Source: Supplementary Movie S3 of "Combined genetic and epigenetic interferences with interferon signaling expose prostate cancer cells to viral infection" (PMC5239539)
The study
The authors use LNCaP cells, a human prostate cancer line, to examine how interferon signalling and epigenetic silencing relate to infection by RNA viruses. Cells are given, or not, drugs that inhibit DNA methylation or histone deacetylation, with or without interferon alpha.

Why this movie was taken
It is one of eight live-cell sequences acquired with identical exposures, one per treatment. If the numbering is right, these cells were pre-treated for 24 h with RG108 (200 µM, a DNA methyltransferase 1 inhibitor) without interferon, then infected in the same drug; the treatment is not printed in the frames and is unsure. The virus is human metapneumovirus carrying a GFP cassette (multiplicity 0.5), not lytic under these conditions. Single panel: grey is phase contrast, green is GFP made in infected cells. One frame was acquired every 10 min; the printed clock runs from 00:00:00 to about 24:40:00 (h:min:s). Scale bar 100 µm.

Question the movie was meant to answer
Does GFP signal appear in these cells after infection, when, in how many cells, and how does it change over time?

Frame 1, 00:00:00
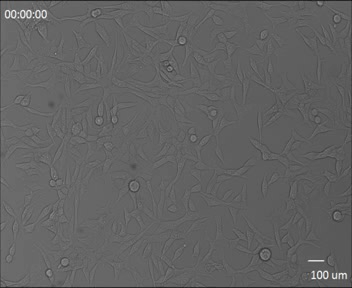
These are LNCaP prostate cancer cells, attached to the dish as a patchy, subconfluent layer of spindle-shaped and angular cells that touch through long processes. Metapneumovirus carries a negative-sense RNA genome. Once it fuses with a cell, its own polymerase transcribes that genome in the cytoplasm, and host ribosomes translate the messages, including the GFP cassette. GFP therefore reports viral gene expression inside a cell, not mere virus attachment. At multiplicity 0.5, random delivery would put at least one infectious unit into roughly 40% of cells, if all were equally permissive.

Normally, RNA sensors trigger interferon, which signals through JAK–STAT to switch on antiviral genes. In other work, LNCaP cells are insensitive to interferon because both JAK1 copies carry inactivating mutations and because JAK1 and several interferon-stimulated genes are silenced epigenetically (PMC5797546). Blocking DNA methylation could lift only the silencing. If this is the RG108 condition, the experiment asks whether that, without added interferon, leaves cells open to infection.

At clock zero no cell shows detectable GFP, as expected if too little viral protein has accumulated; entry itself is invisible here. Most cells are spread and look healthy. A few are round and phase-bright, some in pairs: probably cells in or just out of mitosis, though loosely attached or dying cells could look similar.

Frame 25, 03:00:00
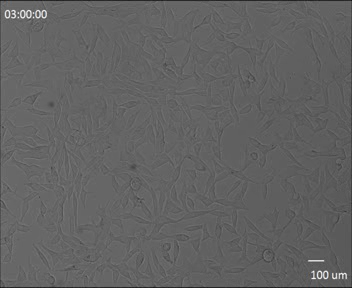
No cell shows detectable GFP by 3 h. That fits the early phase, when incoming genomes would still have to be uncoated and transcribed, and GFP translated and matured. This silence cannot separate infected from uninfected cells, nor reveal interferon signalling. Cells remain attached and spread, with no sign of widespread virus-induced damage; a focus change weakens the contrast midway, so subtle shape changes are unreliable.

The culture is still cycling. One rounded cell near the edge of the layer becomes a touching pair between 01:20 and 01:50, and that pair is no longer round by 03:00: probably cytokinesis, then respreading as daughters rebuild adhesions. Another pair that was round at the start has also flattened. This supports mitosis for several of the round cells noted earlier. However, two large ones stay round throughout, long for an ordinary mitosis, so those may be arrested, poorly attached or dying. The spindle-shaped cells also rearrange their processes and contacts, showing active motility.

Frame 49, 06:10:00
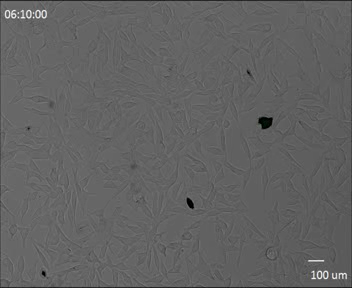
The first infected cells now appear to be making enough GFP to detect. They show as sharp, cell-shaped dark areas, probably because the overlay replaces phase contrast with still-dim GFP; the largest already has a faint GFP signal, which argues against debris or dead cells. None is present at 04:30. One appears by 05:00 beside the open gap, a second by 05:40, and about five by 06:10, with the first two enlarging. That growth probably reflects more of each cell crossing the display threshold as viral mRNA and GFP accumulate, rather than cell swelling.

The positive cells are scattered, consistent with separate primary infections rather than spread between neighbours. Differences in genome dose, entry time or host permissiveness could explain their staggered onset. They remain a tiny minority, well below the 40% estimate, but GFP-negative cells may still be infected.

Most cells stay attached. One of the two persistently round cells loses its smooth outline between 04:30 and 05:00, shrinks to a smaller irregular body and is only a blur by 06:10. Dying or partly detaching fits that better than normal respreading, though neither is proven. It shows no GFP. The other stays round.

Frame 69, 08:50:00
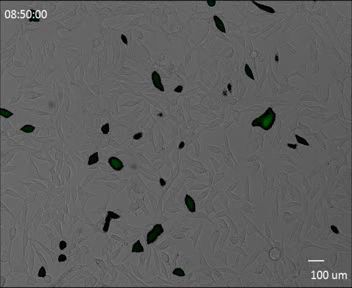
Viral gene expression is now crossing the detection threshold in cell after cell: about five were positive at 06:10, roughly a dozen by 07:00 and about 30 by 08:50. Most of the field is still negative. Positives keep arising far apart, and this soon after infection they are probably staggered primary infections, since progeny virus would need more time to assemble and infect a neighbour. A few touching pairs are ambiguous. One turns on almost together by 07:50, so these could be daughters of one infected cell or neighbours infected in parallel.

Cells that appeared as dark areas now fill with visible GFP, strongest centrally, which supports the earlier reading. Soluble GFP spreads through the cell, so the bright centre probably marks the thickest region. The earliest cell beside the gap is brightest and still changes shape, extending a process by 08:50. GFP-positive cells stay attached, with no obvious lysis or fusion. The persistently round cell remains GFP-negative.

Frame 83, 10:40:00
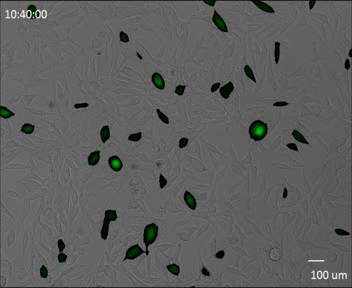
Infected cells keep building up GFP, while fewer new ones cross the detection threshold. Positives rise from about 30 to just over 40, compared with roughly 18 additions in the preceding 110 min. Flat cells also brighten without obvious rounding, so ongoing viral transcription and translation probably outpace GFP loss. New positives are still mostly scattered, consistent with late-onset primary infections.

The bright cell beside the gap changes shape: it withdraws its broad process between 09:20 and 09:40 and stays round, with short residual points, through 10:40. A second bright cell compacts by 10:20. Rounding thickens the cell, so part of their brightening is probably optical rather than new GFP. Mitotic rounding or virus-induced loss of adhesion could explain it; neither cell has divided or lysed.

Two positive patches near each other merge into one lobed outline by 09:40, but overlapping or abutting neighbours would look the same as fusion.

Where the first long-rounded cell blurred away around 05:00, a granular, GFP-negative body sharpens by 10:30. It is probably that cell's fragmented remains, so this death needs no detectable viral gene expression. The other round cell is intact and GFP-negative.

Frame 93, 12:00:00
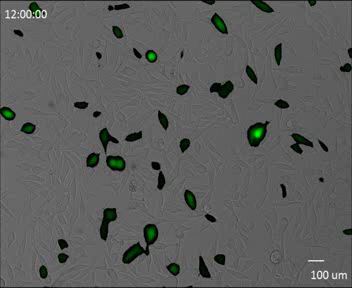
Infection has not stopped at least one strongly GFP-positive cell from apparently dividing. The cell that compacted by 10:20 elongates by 11:00, shows two GFP-rich lobes by 11:20 and widens by 12:00 with the halves still touching. This favours mitotic rounding over adhesion loss for that cell, although the overlay hides any cleavage membrane. If cytokinesis is complete, both daughters inherit GFP and probably cytoplasmic viral genomes, adding positives without new infection.

The cell beside the gap behaves differently: it extends a process again by 11:00 without splitting, so its rounding was reversible. Another positive cell migrates as it rounds up and brightens, probably partly because it is thicker.

Positives rise from just over 40 to about 50, so recruitment continues at roughly the previous rate. Some new ones adjoin earlier positives, but chance neighbours, inherited infection and early spread cannot be separated. Positive cells show no obvious lysis, and the persistently round cell stays GFP-negative.

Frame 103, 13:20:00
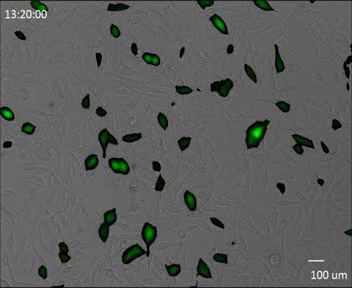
A second strongly GFP-positive cell now divides, so active viral gene expression is not blocking the cell cycle in these cells. The migrating cell that had rounded up is a single sphere at 12:00, has two lobes by 12:20 and forms two bright, similar-sized bodies by 12:40. This is the clearest sign of cytokinesis so far, and it shows that the cell's rounding was mitotic. The daughters stay in contact through 13:20; both carry GFP and probably viral genomes, partitioned with the cytoplasm. The earlier dividing cell still shows two touching lobes, so its daughters have not yet separated or respread.

About five new, mostly isolated cells cross the detection threshold, bringing positives to roughly 55, still a small minority. Late primary infections remain the simplest explanation. One lobed positive outline narrows into two bodies joined at a thin junction, which favours abutting cells over fusion there. The cell beside the gap keeps respreading, no positive cell visibly lyses, and the persistently round cell remains GFP-negative.

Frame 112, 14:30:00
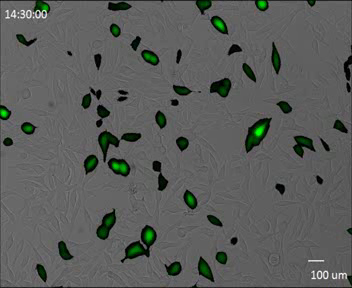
Viral gene expression is now switching on in a local cluster, rather than only in isolated cells. Beside two dim positives, a small GFP-positive patch appears on either side by 13:40, along with a parallel pair nearby; another adjoins them by 14:20, and all enlarge. With one further isolated cell, positives reach just over 60. This clustering makes early neighbour-to-neighbour spread more plausible, but the closest positives are themselves dim and recent, so they are doubtful sources. Sister cells sharing an inherited infection, or neighbours infected in parallel, remain good alternatives; the simultaneous pair could even be two parts of one cell.

Both divided pairs stay in contact, and the more recent pair's cleft becomes less distinct, probably as the daughters respread against each other. Another bright, elongated cell at the culture's edge rounds up by 14:20, possibly entering mitosis. The cell beside the gap lengthens into a spindle, so strong GFP expression has not stopped its shape changes. No positive cell visibly lyses; the persistently round cell stays GFP-negative.

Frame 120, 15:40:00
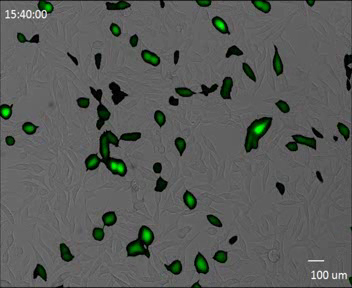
Infected cells stay mobile and keep separate cytoplasms, which argues against fusion. A lobed outline resolves by 15:00 into two bodies joined by a thin strand; a V-shaped one splits into an unequally bright pair. These are probably neighbours pulling apart, or daughters in the first case. Elsewhere, a cell's process reaches a bright divided pair, yet it stays much dimmer, with no sign of the GFP mixing expected if cytoplasm were shared.

In the local cluster, the parallel pair joins by 15:00 into one irregular, growing patch. That favours two parts of one thin cell over two infections, so the case for neighbour spread weakens a little; other cluster patches also enlarge and touch. Positives reach roughly 65, so recruitment remains slow.

The edge cell that rounded up elongates by 15:00, compatible with division or respreading; no cleavage is clear. Both divided pairs remain touching. The cell beside the gap reshapes its trailing processes. No positive cell visibly lyses; the persistently round cell stays GFP-negative.

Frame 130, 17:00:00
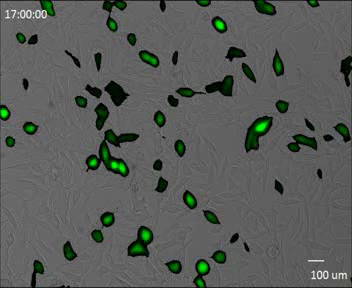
Infected cells still turn over contacts and change shape, while new viral gene expression comes on slowly. About four small positives appear, mostly isolated, bringing the total close to 70; recruitment shows no accelerating second wave that would signal efficient spread. One new positive beside an older, dim cell by 16:20 could be a sister, a parallel infection or local transfer.

Further evidence weighs against fusion. In the local cluster, a bent outline separates into two cells between 16:20 and 17:00. The lower one now broadly contacts a bright divided pair, yet stays dimmer, so any cytoplasmic mixing must be limited. Another pair joined by a thin bridge parts by 16:00.

That bright pair keeps its cleft, whereas the other divided pair becomes a smooth, elongated outline by 16:20. Its daughters may be respreading tightly together, but incomplete cytokinesis cannot be excluded. A bright spindle-shaped cell rounds up by 16:20 and stays round, possibly entering mitosis, without dividing yet. No positive cell visibly lyses; the persistently round cell stays GFP-negative.

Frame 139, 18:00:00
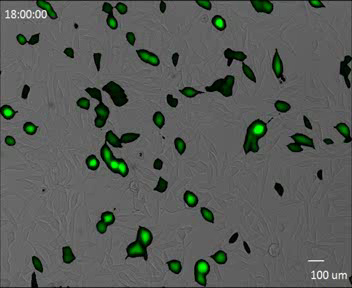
Infected cells mainly rearrange their shapes and contacts this hour, while recruitment nearly pauses: the count stays near 70, with only a few tiny GFP-positive specks appearing, too small to call new infected cells. The bright end of the outline beside the gap rounds up by 17:40, leaving a thin upper process, probably a retraction fibre, while the broad, dimmer part below stays spread. That could be one cell thickening at one end, or a rounded bright cell lying against a flatter, dimmer neighbour. Likewise, a thin, dim cell above the local cluster shortens and brightens by 17:20, a change too fast to need a burst of GFP synthesis.

Two positive neighbours in the lower culture meet by 17:40, and thin processes link other pairs, yet these partners keep unequal GFP. The cell pressed against the bright divided pair also stays dimmer than the pair, but it is brightening as it shortens, so inequality there is becoming a weaker argument against mixing. In bronchial cells, metapneumovirus can pass directly between cells through such extensions (PMC5040343), but no wave of new positives follows here. No new cleavage or lysis is clear, and the persistently round cell remains GFP-negative.

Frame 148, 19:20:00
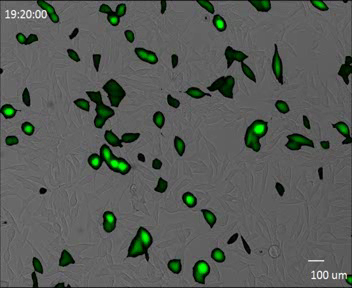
Viral gene expression is still starting in new cells, and the pause noted at 18:00 was partly a detection effect. Three of the specks I would not count then enlarge into cell-sized positive patches by 19:20, so they were probably infected cells just crossing the threshold as GFP accumulated. They bring the total to roughly 75. None touches an obvious bright source. Late primary infection would explain that, but so much time has passed since the first GFP that progeny virus carried through the medium is also possible. At 19:20 a further speck appears in the middle of a spread cell beside the persistently round one, where a thickest region would cross threshold first.

A dim positive cell at the culture's edge becomes two-lobed by 18:20 and stays so, compatible with cytokinesis or simple reshaping. Two bright pairs in the lower culture lose their clear notch and become compact outlines. One lobe stays brighter in each, favouring overlap or close contact over complete mixing, although recent fusion cannot be excluded.

The cell pressed against the bright divided pair is now nearly as bright as the pair. Its total GFP has risen only about as much as in a separate bright cell nearby, while its outline has shrunk, so compaction and display saturation explain the match without GFP transfer.

No positive cell visibly lyses; the persistently round cell is still intact and GFP-negative.

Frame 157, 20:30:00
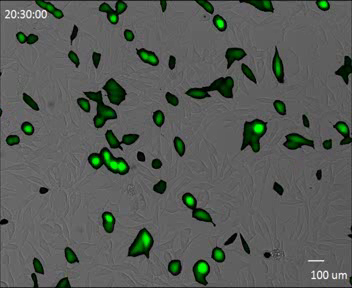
The persistently round cell now dies, which resolves its fate: smooth at 19:20, it is smaller and mottled at 19:40, and by 19:50 it is a granular cluster of bleb-like bodies spilling past its old outline. That abrupt fragmentation fits late apoptosis, with blebbing into apoptotic bodies, although necrosis is possible. Because the cell was round from the start and never showed clear GFP, prior stress, failed mitosis or drug toxicity explains its death better than viral lysis. The spread cell beside it was already crossing the GFP threshold at 19:20, while the round cell was intact, and its dark, dim-GFP patch enlarges by 19:40. The neighbour's infection therefore did not follow the visible death.

Infected cells remain intact and motile. One bright cell leaves the field, and two sets of neighbours make contact by 20:20. A dim cell touching a very bright one extends processes by 20:00 yet stays dimmer, again arguing against cytoplasmic mixing there. By contrast, the bright divided pair and the cell pressed against it now form a chain of three lobes at the top of the display range, so equal brightness can no longer tell contact from mixing. Another bright elongated outline regains two lobes, favouring two cells. Recruitment is slow: one edge speck enlarges into a convincing positive, leaving the total near 75.

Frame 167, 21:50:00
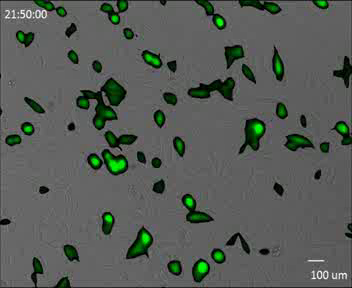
Infection keeps coming on slowly as late single cells: an isolated speck appears by 21:00 in the left of the culture and enlarges into a small GFP-positive patch by 21:40. It touches no bright source, so a late primary infection or virus carried through the medium both fit. The newly positive neighbour of the dead round cell also enlarges and lengthens by 21:50, as a living cell would. Positives remain in the high 70s at most, with no accelerating wave.

The bright three-lobed chain now condenses. The clefts between the divided daughters disappear and the third lobe, the neighbour that had pressed against them, shrinks to a short taper, while total GFP in the chain hardly changes. The neighbour has therefore not crawled away: its contents are drawn into, or over, the bright mass. Fusion would do this, and so would rounding up on top of each other; saturated GFP hides any membrane between them.

Other positive cells still trade contacts. A bright outline at the upper edge resolves into two bodies by 21:40, as expected for separating neighbours or daughters. Two spindle cells meet tip to tip.

No positive cell visibly lyses. The fading of the unlabelled layer at 21:50 is image compression, not cell loss.

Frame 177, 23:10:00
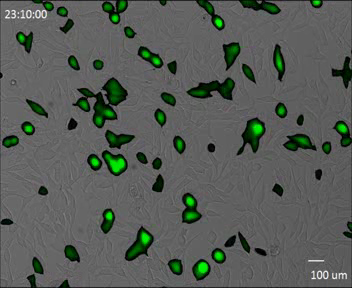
Another cell begins making detectable GFP late in the infection: a speck appears in the middle of the field by 22:20 and enlarges into a dim, compact positive patch by 23:10. It touches no bright source, so delayed primary infection or virus carried through the medium both still fit. Positives remain in the high 70s at most, a small minority among the spread, unlabelled cells.

The dark cell beside the dead round cell lengthens and shifts slightly away from its granular remains, as a living, newly infected cell would.

The daughters of the second infected cell seen dividing (12:20–12:40) now pull apart. Their shared outline had been almost smooth for hours, but its cleft deepens from about 22:20 and two bodies are clear by 23:10. Tight respreading, not fusion or failed cytokinesis, had hidden the boundary. The other divided pair goes the opposite way: with its neighbour it stays one bright, tapering mass.

In the lower culture, a spindle cell shortens against its bright neighbour by 22:20 and brightens, probably because it thickens; a narrow neck still divides them. Another pair merges in outline without equalising its GFP. No positive cell visibly lyses.

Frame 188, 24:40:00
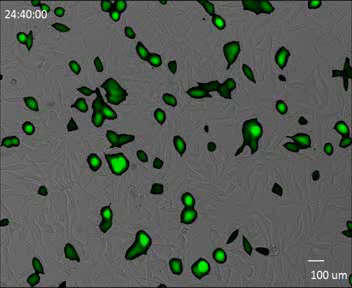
Viral gene expression is still starting in single cells as the movie ends. The compact speck noted at 23:10 now has visible GFP, confirming a late-onset infection. Another speck appears nearby by 24:20. A third lies below a shortening spindle cell from about 23:50 and enlarges as the cell's lower tip withdraws; it could be a new positive or a piece of that tip.

The bright mass formed by the first divided pair and its neighbour loses its taper and becomes one broad outline. Its GFP stays close to what the three lobes held together, so fusion, or cells piled up on one another, is harder to dismiss than departure of the neighbour. The second divided pair instead stretches apart across a narrow neck, so close contact and a smooth outline need not mean fusion.

Overall, positives end near 80, still a small minority. GFP begins near 5 h, recruitment is fastest between about 6 and 9 h, then slows while individual cells brighten. No positive cell visibly lyses and no second wave emerges, suggesting inefficient spread over a day. What limits it, and whether RG108 matters, this movie alone cannot say.

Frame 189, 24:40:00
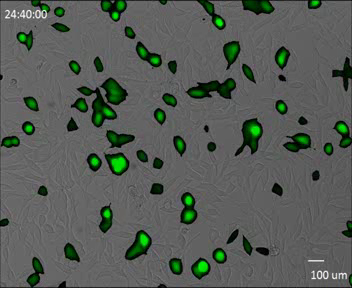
The system shows no further change here: both frames carry the same 24:40:00 clock, and every GFP-positive cell keeps its outline, contacts and brightness. No biological time has passed, so this pause says nothing about whether infection has plateaued. The slightly crisper texture of the unlabelled layer is image compression, not cell movement.

The endpoint therefore stands: about 80 positives among a much larger, attached GFP-negative population, with strong and barely detectable expressers side by side. That spread probably reflects differences in infection time, genome dose and host permissiveness, plus cell thickness. The last dim cells were still gaining signal before the movie stopped, so late-onset infection may not be complete. The bright mass from the first divided pair and its neighbour remains one outline, but its GFP is saturated at the centre, so membranes between tightly apposed cells could be hidden and fusion stays unproven.

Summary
Metapneumovirus uses its own polymerase to transcribe its RNA genome in the cytoplasm, and host ribosomes translate the GFP message. GFP therefore reports viral gene expression, not entry. No LNCaP cell is detectably positive at 00:00 or 03:00. The first cells switch on at about 05:00; about 30 are positive by 08:50, just over 40 by 10:40, roughly 65 by 15:40 and near 80 at 24:40. Early positives are scattered, as separate primary infections would be, and their staggered onset probably reflects differences in genome dose, entry time and permissiveness. Recruitment then slows while individual cells brighten, so GFP production outpaces its loss.

Infected cells stay attached, extend and withdraw processes, and trade contacts. At least two probably divide (11:00–12:40), passing GFP and probably viral genomes to daughters, so not every added positive is a new infection. No positive cell visibly lyses. The two long-rounded cells, both GFP-negative, appear to die: one loses its outline near 04:40 and leaves a granular body by 10:30; the other fragments at 19:40–19:50.

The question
Yes, GFP appears: none at 00:00, the first cells by about 05:00, scattered positives at 10:40, and more, brighter ones at 15:40, 20:30 and 24:40. About 80 cells end positive, a minority of the layer. Recruitment is fastest at about 6–9 h, then slow, with no second wave. The movie answers clearly for appearance and timing, and partly for number and intensity: touching cells merge in outline, dim cells fall below threshold, cells divide or leave the field, and rounding and saturation distort brightness. It cannot separate late primary infection from slow spread. Nor can it show an effect of RG108 alone. In the sister movie that is untreated by file order, GFP begins later (about 08:20) and ends in fewer, brighter outlines (roughly 40 against 65 here), but the one labelled interferon by the same order ends with about 100. With one field per treatment and uncertain numbering, such differences cannot be assigned to a drug.

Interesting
1. Cells with strong GFP divide (12:20–12:40 is clearest). That pair's outline is nearly smooth for hours, then parts from about 22:20. Viral gene expression may spare the cell cycle, letting infection pass by inheritance. Fairly sure of division, unsure of genome inheritance. Test: a nuclear marker, lineage tracking and viral RNA FISH in daughters.

2. The other divided pair and a neighbour form a bright three-lobed chain at 20:30. From about 20:50 its clefts vanish and the neighbour's lobe shrinks into the mass, leaving one broad outline at 24:40 with nearly the same total GFP. The neighbour did not leave. This could be late fusion, which metapneumovirus F protein can drive in other cells, depending on strain and conditions (PMC4620442), or rounding and overlap. Low to moderate confidence, since GFP is saturated and other contacts kept unequal GFP. Test: membrane and nuclear labels, mixed-colour cells, fusion inhibitor.

3. A GFP-negative round cell dies at about 19:40, and the cell beside it becomes positive and elongates. The neighbour's first GFP speck is already there at 19:20, while the round cell is intact, so signals released by the visible death did not start its infection; coincidence is the simplest reading. Fairly sure of the order, from one event. Test: a caspase reporter, with neighbour conversion timed against many deaths and random positions.

